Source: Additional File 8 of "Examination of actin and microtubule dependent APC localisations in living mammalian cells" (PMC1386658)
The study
The authors express the tumour suppressor protein APC, fused to GFP, in cultured mammalian cells and use live fluorescence imaging to examine where the protein is found and how it behaves over time. They also use deletion constructs and drugs that act on the cytoskeleton.

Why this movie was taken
It shows cells from cultures seeded and transfected to be largely confluent, so that cells touch their neighbours; other movies in the set show subconfluent cells. The cells are living COS-7 cells transiently transfected with GFP-tagged human APC; no drug treatment is mentioned for this movie. GFP-APC is the only marker. There is a single panel of widefield fluorescence, 63x oil objective, about 37 °C. The display appears to be inverted greyscale, so darker would mean more GFP signal. One frame was taken every 10 s, 93 frames in the file (about 15 min if none were dropped). No clock or scale bar is visible in the supplied frames.

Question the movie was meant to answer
In confluent cells, where in the cell is GFP-APC found, and how does its distribution behave over time?

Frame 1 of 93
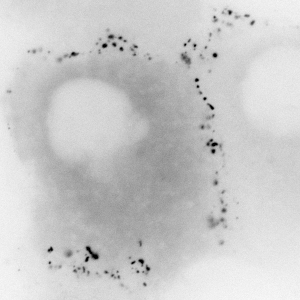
This COS-7 cell makes human APC fused to GFP, a very large scaffold protein that normally helps destroy β-catenin and also binds microtubules, directly and through EB1. In other work on fibroblasts, kinesins help carry APC outward, and it gathers in clusters along microtubules at the periphery (PMC4895226). Here the cells touch their neighbours, so the movie asks whether APC still collects at the edge when that edge is a contact, and whether it moves or stays put.

At the start, APC exists in two pools. A diffuse pool fills the cytoplasm and is much weaker over the large nucleus, as expected for a fusion too big to diffuse through nuclear pores. A second pool is concentrated in puncta and clumps almost entirely at the periphery. They line three margins, and beyond each lies weak diffuse signal, so those neighbours probably make some GFP-APC too. The sparse fourth margin faces an area with almost no signal, either cell-free or an unlabelled cell. Puncta also continue past the shared corner, apparently along a border between two neighbours. This pattern suggests APC marks contacts, although membrane is unlabelled and I cannot tell which cell owns each punctum.

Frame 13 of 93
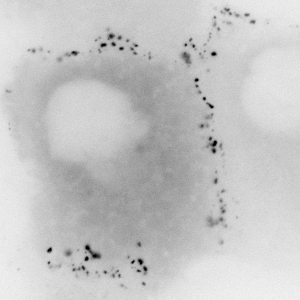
Over these two minutes, APC at the cell margins stays at its sites. The same puncta and clumps can be recognised along all the occupied edges, and the upper part of the single file facing the neighbour keeps its spacing and curve. Motor-driven cargo moving at typical kinesin speeds would cross much of the cell in this time, so most of this APC is probably anchored or held in a slowly exchanging assembly. In companion movies of this study, subconfluent cells show APC as restless fans of microtubule ends at cell corners, quite unlike these separate, persistent puncta; that favours attachment at the cortex or contact, though a stabilised microtubule remains possible.

The clusters do rearrange locally. In the compact group partway along the neighbour-facing border, an elongated punctum swings from lying across the border to lying steeply along it, while a small unit beside it fades. The elongated clump at the far end of the cell from the nucleus also changes shape slightly. This suggests small units on flexible tethers, though changes in focus could contribute. No clear traffic of puncta crosses the cytoplasm, and the diffuse pool looks unchanged; small, fast particles could be missed.

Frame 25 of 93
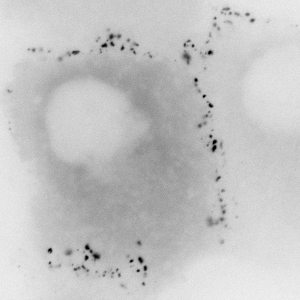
APC clusters exchange material with each other while remaining at the same margins. In the compact neighbour-facing group, two large puncta join into one continuous column by about 3.5 minutes, then part again at a different place: the middle unit, which belonged to the upper punctum, leaves with the lower one. These puncta are therefore composites whose units can change partners within about a minute, which fits multimeric APC assemblies or several tethers held close together.

Along this border, several puncta between the middle of the file and a point beyond the compact group have begun to slide toward the multicellular corner, by about 0.3–0.8 µm in two minutes if the nucleus is about 20 µm across. The first punctum of the file hardly moves, so this is not drift of the whole field. Near the corner, the bright isolated punctum creeps about 0.8 µm toward the small puncta beside it. Such speeds are far below kinesin runs; slow movement of the cortex or contact is more likely, though neither is labelled. No puncta stream outward through the cytoplasm.

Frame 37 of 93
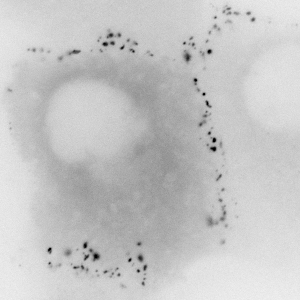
The same margins still hold APC after six minutes, and the puncta along the neighbour-facing border keep sliding together toward the multicellular corner. The middle of the file, the compact group and a punctum beyond it each move about 0.4–0.8 µm in these two minutes, while the first punctum barely moves, so the upper file is becoming more closely packed. A moving or shortening strip of cortex, or a shifting contact, could carry them; independent tethers pulled the same way remain possible.

Clusters also change shape as they move. The two large puncta of the compact group draw farther apart after trading a unit, and the lower one turns from upright to more sideways. In the file, a large punctum bends and stretches, with a smaller extension on its side away from the corner. At the corner, the broad, many-unit cluster pulls in and gains a dense core, the opposite of loosening.

The isolated punctum at the corner now moves only about 0.2 µm, so its earlier motion was not sustained. The cytoplasmic pool shows no clear outward stream.

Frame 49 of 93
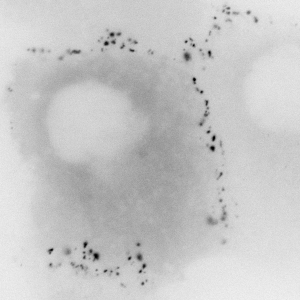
APC remains held at the same cell margins after eight minutes, but some clusters open into smaller units. At the margin farthest from the nucleus, a compact punctum beside the large clump splits into two or three small ones. The isolated punctum at the corner, previously compact and round, grows a tail within about 20 seconds, is clearly elongated by 40 seconds and stays so, with a smaller unit beside it. Both were probably composites, though a change in tilt or focus could contribute.

The slide along the neighbour-facing border continues. A large punctum partway down the file moves about 0.6 µm toward the corner and closes on the faint one ahead of it, mostly in the second minute, and the compact group and the punctum beyond it move about 0.3–0.6 µm the same way. The small unit split from the next large punctum stays nearly in place, so not every unit follows. Mostly shared movement with a few laggards fits puncta linked to a slowly moving cortex or contact, with individual tethers of differing hold. No stream of puncta arrives from the cytoplasm.

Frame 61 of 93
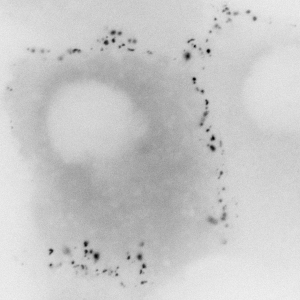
APC is still held at the same margins after ten minutes, and the slide along the neighbour-facing border is slowing: the large puncta of the file and the compact group now move by only about 0.2 µm or less. Whatever was moving this border was therefore temporary, as a local contraction or a contact settling into place would be.

Individual clusters change form reversibly. The isolated corner punctum, stretched two minutes ago, becomes compact and almost round again within about a minute, with only a faint smaller unit beside it. The cluster may tilt, or its units may separate and regroup on flexible links.

At the margin farthest from the nucleus, the innermost punctum fades and blurs within about a minute, shifting sideways by less than 1 µm, while its neighbours stay sharp. A local move out of focus is likely, though partial disassembly could also dim it. At the outer edge of this patch, two separate units close up from about 1 µm apart until they form a short bar. No punctum visibly travels in from the cytoplasm, so local rearrangement still dominates over visible delivery.

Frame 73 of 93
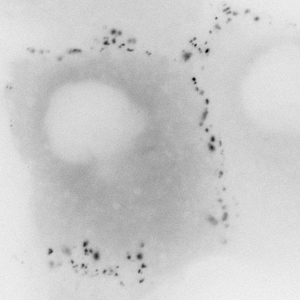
APC remains confined to the same margins after twelve minutes, and its clusters keep reorganising without visible supply from the cell interior. The earlier slide of the neighbour-facing puncta toward the corner has nearly stopped. At the multicellular corner, a curved bar resolves into separate small puncta, while the large cluster beside it, which had gathered a dense core, becomes irregular and paler again. Loosening of a composite assembly would explain both, though tilt or defocus could contribute to the second.

Elsewhere units become harder to separate: in the neighbour-facing file, adjacent units below the third large punctum blend into one streak, in the compact group the lower punctum takes in a small unit beside it, and along the margin nearest the nucleus a pair blurs together. Overlap or defocus may explain these, but units have joined and parted here before. The first punctum of the file stays sharp and fixed, so any focus change is local.

Small round clearings in the cytoplasm become more distinct and last for tens of seconds; they are probably vesicles or other organelles that exclude APC.

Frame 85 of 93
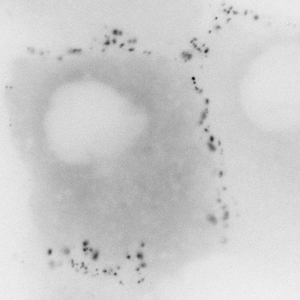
APC is still held at the same margins after fourteen minutes, and its clusters keep changing internally without leaving their sites. At the multicellular corner, the large cluster that had become pale now shows distinct units within its outline, much as it did at the start before it gathered a dense core. It therefore looks like a composite that tightened and then loosened again; simple defocus is a weaker explanation, though part of the paling may be photobleaching.

At the margin farthest from the nucleus, the bar at the outer end of the short column parts into two smaller units less than 1 µm apart, undoing their earlier joining. In the compact neighbour-facing group, the opposite occurs: the lower large punctum pales and elongates obliquely until it touches the upper one. Since this pair has already joined and traded a unit, material could pass between them again, but contact alone does not show it. Flexible tethers to cortex or microtubule ends remain plausible, but neither is labelled.

The two clearest vesicle-like clearings stay nearly in place for about 40 seconds to a minute, then fade, probably by leaving focus. No APC puncta visibly stream outward through this cytoplasm.

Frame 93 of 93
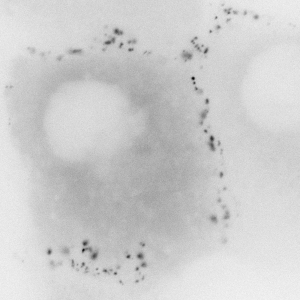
APC ends the movie, after about 15 minutes, at the same margins where it began, and over this last 80 seconds its clusters only rearrange locally. At the margin farthest from the nucleus, two neighbouring small units become joined by a thin arched bridge within about 40 seconds, while at the outer edge of that patch a close pair spreads from roughly 0.7 to 1.2 µm apart. Along the margin nearest the nucleus, two adjacent puncta blend into a bar. In the compact neighbour-facing group, the lower punctum swings more upright, still touching the upper one; pivoting on a tether would explain this, though units sliding past each other could look similar.

The first punctum of the file stays fixed, and no APC visibly streams outward. Many puncta are by now paler than at the start, and so is the diffuse pool; bleaching and defocus contribute, so this fading does not by itself show APC leaving. In this cell, then, APC is mainly held at edges, many facing neighbours, in mobile but confined assemblies. Whether microtubule ends, cortex or junction proteins hold them, and how fast molecules exchange, needs other markers or photobleaching.

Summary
APC binds microtubules and their ends, and in other cells kinesins help carry it outward. In this confluent COS-7 cell, GFP-APC forms a diffuse cytoplasmic pool, weak over the nucleus, and a clustered pool held at particular margins. Both are present at the start and persist for about 15 minutes. The clusters stay at their margins but change in three ways. First, they are composites that trade units: in the compact group, two large puncta join at about 3.5 min and part with the middle unit changing partner; they touch again at the end. By about 5 min the elongated clump at the end farthest from the nucleus has opened into several units. Second, they change shape reversibly: the isolated corner punctum stretches by 8 min and is compact by 10 min, and the large corner cluster tightens, then loosens. Third, many neighbour-facing puncta slide together toward the multicellular corner by about 1–2 µm during the first 8–10 min, then nearly stop, while the first punctum of the file moves less than 1 µm. This fits assemblies linked to a slowly moving cortex or contact. No supply from the cytoplasm is visible.

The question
In this cell, GFP-APC is diffuse in the cytoplasm and concentrated in clusters at the periphery, including the border facing a neighbour. The clusters remain at the same margins while moving by up to about 2 µm (assuming a 20 µm nucleus), without visible streams from the interior. Frames 1, 25, 49, 73 and 93 all show this persistence; comparing them shows the rearrangement. In a companion movie of the same study, similar strings of puncta at a contact outlast nocodazole while microtubule-associated clusters largely disappear. This makes a junction or cortical attachment more likely here than microtubule ends, but this movie cannot test it.

The movie answers the question clearly for location and minute-scale behaviour in this cell, but only partly for confluent cells in general. Membranes, junctions and microtubules are unlabelled, overexpression may affect clustering, and 10 s sampling could miss faint or fast particles. Clusters lose roughly a third or more of their signal and the diffuse pool about a quarter; bleaching and defocus cannot be separated from loss of APC. Stable position does not exclude turnover: at fly junctions, GFP-tagged E-APC recovers with a half-time near 60 s (PMC522808).

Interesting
1. APC lines the three margins beyond which weak GFP-APC signal is also seen, and nearly misses the one facing almost no signal. That side may be a free edge or touch an unlabelled cell, so contact, or APC made by both partners, could select the sites. The pattern is clear; its cause is not. Imaging membrane and cadherin with APC, and mixing expressing with non-expressing cells, would test this.

2. Puncta converge on the multicellular corner. Those along the neighbour-facing border slide toward it and stop, and the isolated punctum moves about 2 µm toward a small group whose clearest early unit hardly shifts. Cortical contraction or a shifting contact could do this. I am fairly sure of the movement, less of the mechanism. Imaging membrane and myosin II, then inhibiting myosin with blebbistatin, would distinguish these possibilities.

3. Large clusters are composites: one unit changes partner in the compact group, the far-end clump opens, and the large corner cluster tightens and loosens. They may be multimeric APC assemblies or several tethered tips grouped together. Confidence is good for the unit exchange, moderate elsewhere because focus and overlap change. Z-stacks with labelled tubulin and EB1, photobleaching recovery, and mutants lacking oligomerisation or microtubule-binding regions would test this.

